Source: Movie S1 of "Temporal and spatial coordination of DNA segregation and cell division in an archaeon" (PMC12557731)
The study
The authors film living cells of the archaeon Sulfolobus acidocaldarius, and combine this with staining of fixed cells, mutants and computer simulations, to ask how the handling of DNA and the division of the cell are related.

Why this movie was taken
It is part of the basic description of unperturbed cells. The cells are wild type (strain DSM639), with no mutation or drug treatment. The membrane is labelled with CellMask Deep Red (shown in grey) and the DNA with SYBR Safe (shown in cyan). Cells were held under a soft Gelrite pad and imaged at 75 °C on a heated spinning disc microscope, one image every 15 s. The file is a small crop, 45 by 45 pixels, in a single panel with both channels overlaid. It has 600 frames. No clock is visible in the frames seen; the total duration and the scale are not stated for this movie.

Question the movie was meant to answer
How do the position, shape and movement of the DNA change over time in a living wild-type cell, and how do any changes relate in time and space to changes in the cell outline?

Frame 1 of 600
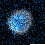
This is a single cell of *Sulfolobus acidocaldarius*, a roughly spherical archaeon about a micrometre across that grows in hot acid. One membrane, supported outside by a protein S-layer, encloses a cytoplasm with no nucleus, so its circular chromosome lies free, folded by small chromatin proteins such as Alba and Cren7. In other work, cells replicate from three origins, spend a long G2 with two chromosome copies, and then divide with ESCRT-III polymers: a CdvB ring templates CdvB1 and CdvB2, which constrict once the proteasome removes CdvB. No mitotic spindle is known, and how the copies are separated, and how that is timed against constriction, is less clear. The movie tests this by following DNA and membrane together.

Here the cell is undivided: CellMask outlines one nearly round body with no furrow. SYBR Safe signal is spread through much of the interior as a loose, uneven mass, stronger toward one side and reaching close to the membrane there, and weaker at the opposite side. I see no two separate compact nucleoids. The cell is probably in G2, before segregation, but one frame cannot give DNA content. The fine speckle is mostly noise at this signal level, so it should not be read as chromosome domains.

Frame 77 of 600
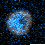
The chromosome mass keeps rearranging inside a cell that has not begun to divide. Over about 19 minutes, the CellMask outline stays a single near-round body of constant size with no furrow. The SYBR Safe signal does not hold one arrangement: its densest part shifts from one side to the middle, toward the opposite side for several minutes, then back. The lopsidedness in my first note was therefore a passing state, not a fixed anchoring site.

In the current frame the DNA occupies mainly one side, leaving a DNA-poor zone opposite, but it is still one loose mass, not two nucleoids. Without a nuclear envelope, the chromosome is probably being moved by thermal motion and cytoplasmic activity. Rolling of the cell, or DNA moving through the focal plane, could look similar. Because earlier asymmetries disappeared, this one does not yet show compaction or the start of segregation.

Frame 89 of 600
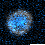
The chromosome stays mobile and undivided, and the cell shows no sign of starting division. Over about 3 min, the DNA-poor zone from my last note fills in, partly reopens as the SYBR Safe mass returns to its earlier side, and is filled again now that DNA spreads across most of the interior. The mass therefore redistributes within tens of seconds, without a steady direction. That fits a loosely folded chromosome jostled in the cytoplasm better than one held at a fixed membrane site, although cell rolling or movement through the focal plane remains possible.

About 30 s before the current frame, the DNA briefly looked denser at two opposite sides, but signal continued between them and the pattern was gone one image later. I would not call that segregation, which should leave two lasting masses. The CellMask outline stays round and unfurrowed, so these DNA movements occur without a visible shape change.

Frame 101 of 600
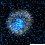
The chromosome now changes shape as well as position, still as one connected mass in an undivided cell. Over about 3 min, the SYBR Safe signal goes from filling most of the interior to a band across the cell, which changes tilt and width over several images. DNA then becomes densest near one side, and 30 s later gathers into a tighter patch from the centre toward the opposite side, leaving a broad DNA-poor margin.

That last shift is fast enough to suggest a loosely held, deformable nucleoid, probably moved by thermal and cytoplasmic agitation. A flattened mass turning, so that it is seen first edge-on and then face-on, could look the same in one optical section. The current patch may hint at compaction, but a single image cannot separate that from another passing arrangement. CellMask shows a round, unfurrowed cell, so there is no sign of ESCRT-III constriction.

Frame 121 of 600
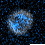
The chromosomal DNA may be starting to part into two groups, although the cell itself has not begun to divide. Over about 5 min, the tight patch in my last note spreads into a band, so it was not lasting compaction. SYBR Safe signal then gathers near one side of the cell and returns to the middle, before becoming denser in two places: beside the membrane on that side and toward the opposite side.

This two-part pattern is visible about 30-60 s before the current frame and again now, with weaker signal between, so it is somewhat more persistent than the earlier one. If it is segregation, the sister chromosomes are probably being drawn apart while still loosely folded. Neither group is compact, however, and one deformable mass bending through the optical section could look the same. CellMask still shows a near-round cell without a furrow, so any separation here precedes visible constriction.

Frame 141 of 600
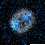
The cell is now separating its DNA into two nucleoids, most likely sister chromosomes, before its outline shows any division furrow. Over about 5 min, the two-part pattern in my last note at first weakened, with signal refilling the space between. The SYBR Safe signal then gathered into two masses on opposite sides, and these have persisted for roughly the last 2.5-3 min. The gap between them is now mostly DNA-poor, with only faint signal across it, and one mass lies against the membrane.

This persistence makes a bending single mass less likely. Neither mass is brighter than the earlier spread; peak and total signal are both below their levels 10 min ago, so separation is not yet accompanied by measurable compaction. Some DNA may lie outside the optical section. The force is unknown here; in other work the ParA-like SegA and its DNA-binding partner SegB contribute to segregation in Sulfolobales (PMC12284271). CellMask shows a nearly round outline, so visible constriction is not pushing the DNA apart, although a ring could already be assembled, unlabelled, between the masses.

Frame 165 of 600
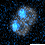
The cell has begun to divide, and its furrow forms between two nucleoids that had already separated. Over about 6 min, the sister masses never merge again. About a minute into this interval they start to compact, and their peak SYBR Safe signal rises by some 60% over the next 4 min, while the rest of the cytoplasm keeps little signal.

Constriction starts while compaction is under way. About 4 min ago CellMask signal began to build up across the middle of the cell, between the nucleoids, before the outline narrowed. That is probably membrane folding inward from above or below the optical section. The outline then lengthens and indents over roughly the last 2 min, giving two lobes with one nucleoid each. Separation thus comes first, and compaction and membrane ingression largely overlap, as reported for this species (PMC7372223). Unlabelled CdvB1 and CdvB2 are probably constricting here, after CdvB removal.

Both nucleoids lie near the membrane on the same flank, not at the far poles, which hints at membrane association, though one optical section cannot establish it. The lobes still appear joined.

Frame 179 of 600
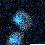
The cell divides, and each daughter inherits one nucleoid. Over about 3.5 min, the CellMask furrow deepens on both flanks, but by the end much more on the flank that carries the nucleoids, so the lobes stay joined longest on the opposite flank. The single membrane band across the middle meanwhile resolves into two, with a darker line between them, so the daughters already have separate facing membranes over part of the division plane. Then, within a single 15 s step, the daughters spring apart and a dark gap opens. The unlabelled ESCRT-III polymers, probably CdvB1 and CdvB2 with Vps4 disassembling them, presumably closed the last connection. Scission itself is not resolved and could have come slightly before the jump, with the cells held together by adhesion. Similar springing apart is known in this species (PMC8383144).

The remaining link was probably where the upper daughter still tapers toward its sister, and a thin bridge too faint to resolve could remain. No concentrated SYBR Safe signal crosses the division plane. Both nucleoids stay on the same flank through constriction, and their peak signal is only about a tenth below its maximum, so there is little decompaction yet.

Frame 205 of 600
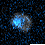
The daughters are now fully separate, so division is complete, while the remaining daughter's chromosome stays close to its compact state. Over about 6.5 min, the dark gap widens. About 3.5 min after separation the sister leaves the view within about 30 s while this cell hardly moves, which makes the thin bridge I left open unlikely. Drift under the soft pad, or active movement, probably carried the sister away; newborn cells often move off in other work (PMC8383144).

The remaining daughter rounds only partly. It keeps a straight side that faced its sister, the former division face, ending in a taper where the two last touched. In other work the S-layer flattens the membrane beside the furrow (PMC12207459), so it may be holding this shape. The SYBR Safe mass lies at the other end of that face and broadens only slightly, covering about a third of the interior; any decompaction is small. The opposite side and the taper stay DNA-poor. Before division, DNA changed sides within tens of seconds, so mobility is now restricted, perhaps by residual compaction or membrane association.

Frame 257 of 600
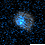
The daughter's chromosome remains confined to one side about 19.5 min after separation, so full pre-division mobility has not returned. Over the latest 13 min the SYBR Safe mass shifts from the end of the straight division face partway along it toward the taper, and slightly closer to the cell centre, but it never crosses to the opposite side. It still covers roughly a third of the interior, with a peak only slightly lower, so decompaction has made little progress.

Before division, DNA changed sides within tens of seconds, so this lasting offset suggests a slow exit from the divided state. Residual compaction by chromatin proteins or a membrane association could each explain it. The inward shift argues against rigid attachment of the whole mass, although slight cell rolling could mimic it.

The CellMask outline keeps the straight division face and the taper almost unchanged. In other work newborn cells round up within about 30 s (PMC8383144), so this shape is unusually persistent and is probably held by the S-layer or the pad. Nothing here shows whether replication has begun.

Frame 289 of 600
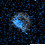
The daughter's chromosome stays on the same side of the cell but now spreads along the former division face, so it is confined without being rigid. Over about 8 min, the SYBR Safe mass first remains a broad patch, draws into a smaller, denser one, and then within about 3 min stretches into a band along the straight membrane toward the taper. The brief tightening does not last, so I would not call it renewed compaction.

The inward shift in my last note has reversed, which fits a flexible nucleoid with a loose or partial association with this part of the membrane. Slow mixing of a still partly compact chromosome could also keep it there, and a turning flattened mass could mimic the band. Peak SYBR Safe signal falls by about a quarter as the band forms, which may reflect looser packing, but DNA leaving the optical section could contribute.

CellMask shows the straight face and the taper unchanged, so the envelope is holding its shape. I see no furrow or second nucleoid.

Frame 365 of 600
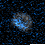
The daughter's chromosome is still confined to one side about 46.5 min after separation, but it keeps reshaping there. Over the latest 19 min, the SYBR Safe mass stays stretched along the former division face, gathers briefly into a denser patch about midway, then extends again as a patchy band. The far side never becomes the DNA-rich one. The band is the usual state in this interval, and its peak signal remains about a third below that of the earlier patch, so some loosening may have lasted, although less signal in the section overall could contribute.

Such long confinement makes slow mixing alone a weaker explanation, because reshaping takes only minutes. A loose association with the membrane along this face, or persistent chromatin folding that limits spreading, fits better; a cell held in one orientation under the pad would keep the offset in view.

CellMask shows the straight face and the taper essentially as they were 40 min ago, so the envelope is stable in this shape and not visibly relaxing. In other work *Sulfolobus* G1 is short, so replication may already be underway, but this signal cannot show it.

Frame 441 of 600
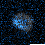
The daughter's chromosome remains on the same side about 65.5 min after separation, still flexible but not redistributed through the cell. Over the latest 19 min, the SYBR Safe mass spreads along the former division face, becomes denser toward its blunt end, then loosens and extends again toward the taper. Such reversible shifts look like fluctuation of a loosely folded chromosome, not a new round of compaction.

In the current frame, patchy DNA signal reaches past the cell centre, but averaged over the interval the far side stays as DNA-poor as before, so this is not a trend of decompaction. The lasting offset still fits a loose membrane association or a cell held in one orientation; neither is tested here.

CellMask shows the taper and the straight face holding steady. The S-layer may help preserve this shape. I see no clear growth, furrow or second nucleoid.

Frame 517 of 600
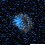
The daughter's chromosome is still offset to the same side about 84.5 min after separation, and its behaviour has not visibly changed. Over the latest 19 min, the SYBR Safe mass first stretches along the straight division face to the taper and loosens. It then gathers toward the blunt end, where its densest part stays for roughly the last 7 min, leaving the taper comparatively DNA-poor. Similar gathering reversed before, so this is probably another fluctuation of a flexible nucleoid and not new compaction.

Because the DNA leaves the taper while remaining on the same side, any membrane association is unlikely to hold the whole mass at fixed points. Confinement by residual chromatin folding, or by the cell's flattened shape, remains possible.

CellMask shows the taper and straight face persisting without clear growth or a furrow. The far side keeps only about an eighth of the DNA signal of the near side, so there is no sign of gradual spreading.

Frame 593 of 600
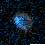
The daughter's chromosome keeps its offset about 103.5 min after separation, still fluctuating within the same side. The gathering in my last note did reverse: within about 3 min the SYBR Safe mass loosens into a broad, even patch. Later it becomes denser again near the blunt end, and it now sends a weaker extension along the division face toward the taper. The return to the same place suggests a preferred position.

Partway through, the whole cell rocks by roughly 15-20 degrees for about 5 min and turns back, and the DNA-rich side turns with the outline. The offset is therefore fixed relative to the cell envelope and is not set by the surroundings. That fits a membrane association or cell shape, although residual folding in a slowly mixing cytoplasm could also be carried along.

The far side remains DNA-poor. CellMask shows the asymmetric outline persisting, with no furrow. Its area has risen by no more than about 5% since separation settled; with a typical doubling time of about 4 h (PMC13584746), more than 20% would be expected by now. Growth is probably slowed, perhaps by light, dye or the pad, and replication status stays unknown.

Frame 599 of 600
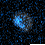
The daughter's chromosome ends the movie still confined to one side and still flexible there, about 105 min after separation. Over the last 90 s, the densest SYBR Safe signal stays toward the blunt end while a band along the former division face toward the taper strengthens and fades between images; it is fairly continuous now. This is the same fluctuation as before, not new compaction or segregation, and CellMask shows no furrow. Total SYBR Safe signal is again well above its low point around mid-movie while CellMask has faded steadily, so the earlier dimming of the DNA was not bleaching alone; depth in the section probably contributed.

Overall, a roaming, diffuse chromosome mass became two separated nucleoids before visible constriction, and these compacted as the membrane began to fold in between them, probably ensuring that each daughter received a copy before ESCRT-III closed the neck. The chromosome later reshaped within its side, but full roaming did not return. Membrane association, residual folding and cell shape remain untested explanations for this confinement.

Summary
*Sulfolobus* has no nuclear envelope, so its chromosomes move freely in the cytoplasm and must be parted before ESCRT-III polymers close the neck. All 600 images differ, so at 15 s each the movie covers about 150 min. From frame 1 to about frame 120 (30 min), the round cell held one loose DNA mass that could shift sides within tens of seconds. A two-part pattern flickered near frames 117-121, weakened, then became lasting from about frame 129. At first the two masses were not brighter than the spread DNA. They compacted from about frame 145 to 158, while membrane signal built up across the gap between them from about frame 148. The outline indented from about frame 157, and the daughters sprang apart between frames 178 and 179, each with one nucleoid. Constriction therefore took about 5 to 8 min, depending on which sign marks its start. The sister left the view at frame 193-194. The remaining daughter's DNA stayed on one side, reshaping along the former division face, for about 105 min to the end. Known biology suggests CdvB1 and CdvB2 drove constriction; neither was labelled.

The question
The movie answers the order of events clearly for this one cell, and the cause only partly. DNA was diffuse and mobile in a round cell (frames 1 to 116), separated into two lasting masses (from about frame 129), and compacted (frames 145 to 158) while the membrane began to fold inward between the masses (from about frame 148). Separation preceded the first clear sign of ingression by nearly 5 min; compaction and ingression largely overlapped. The furrow formed in the DNA-poor gap, and no DNA was seen trapped there (frames 165 to 179). Visible constriction therefore did not start the separation. The movie does not show what moves the DNA, whether DNA positions the ring, or whether an unlabelled ring was already present. One optical section of one cell limits the reading of depth and DNA amount.

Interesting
1. The daughter's DNA stayed on one side from frame 179 to 600, unlike the roaming DNA before division, and when the cell rocked near frames 530-550 the DNA side turned with it. The offset is therefore set by the cell itself; a loose membrane association, residual folding or cell shape could hold it. I am confident of the offset and unsure of the cause. Peripheral SegB foci hint at membrane tethers in a relative (PMC12284271). Test: 3D imaging of many daughters with a labelled chromosomal locus.

2. Both nucleoids lay on the same flank during constriction, not at the far poles. In a second wild-type division from this study (Movie S2) they lay on opposite flanks, so the shared flank is not a rule. Separation may need only a gap at the division plane. Confidence is moderate. Test: 3D nucleoid positions relative to labelled CdvB, with and without SegA and SegB.

3. The furrow ended deeper on the nucleoid-bearing flank, and the daughter kept a straight former division face and a taper at the last contact for over 100 min, whereas rounding within 30 s is reported (PMC8383144). The S-layer, which flattens the furrow in other work (PMC12207459), or the pad may hold this shape, and growth seemed slow. The shape is clear; the mechanism is a guess. Test: S-layer mutants and softer confinement.

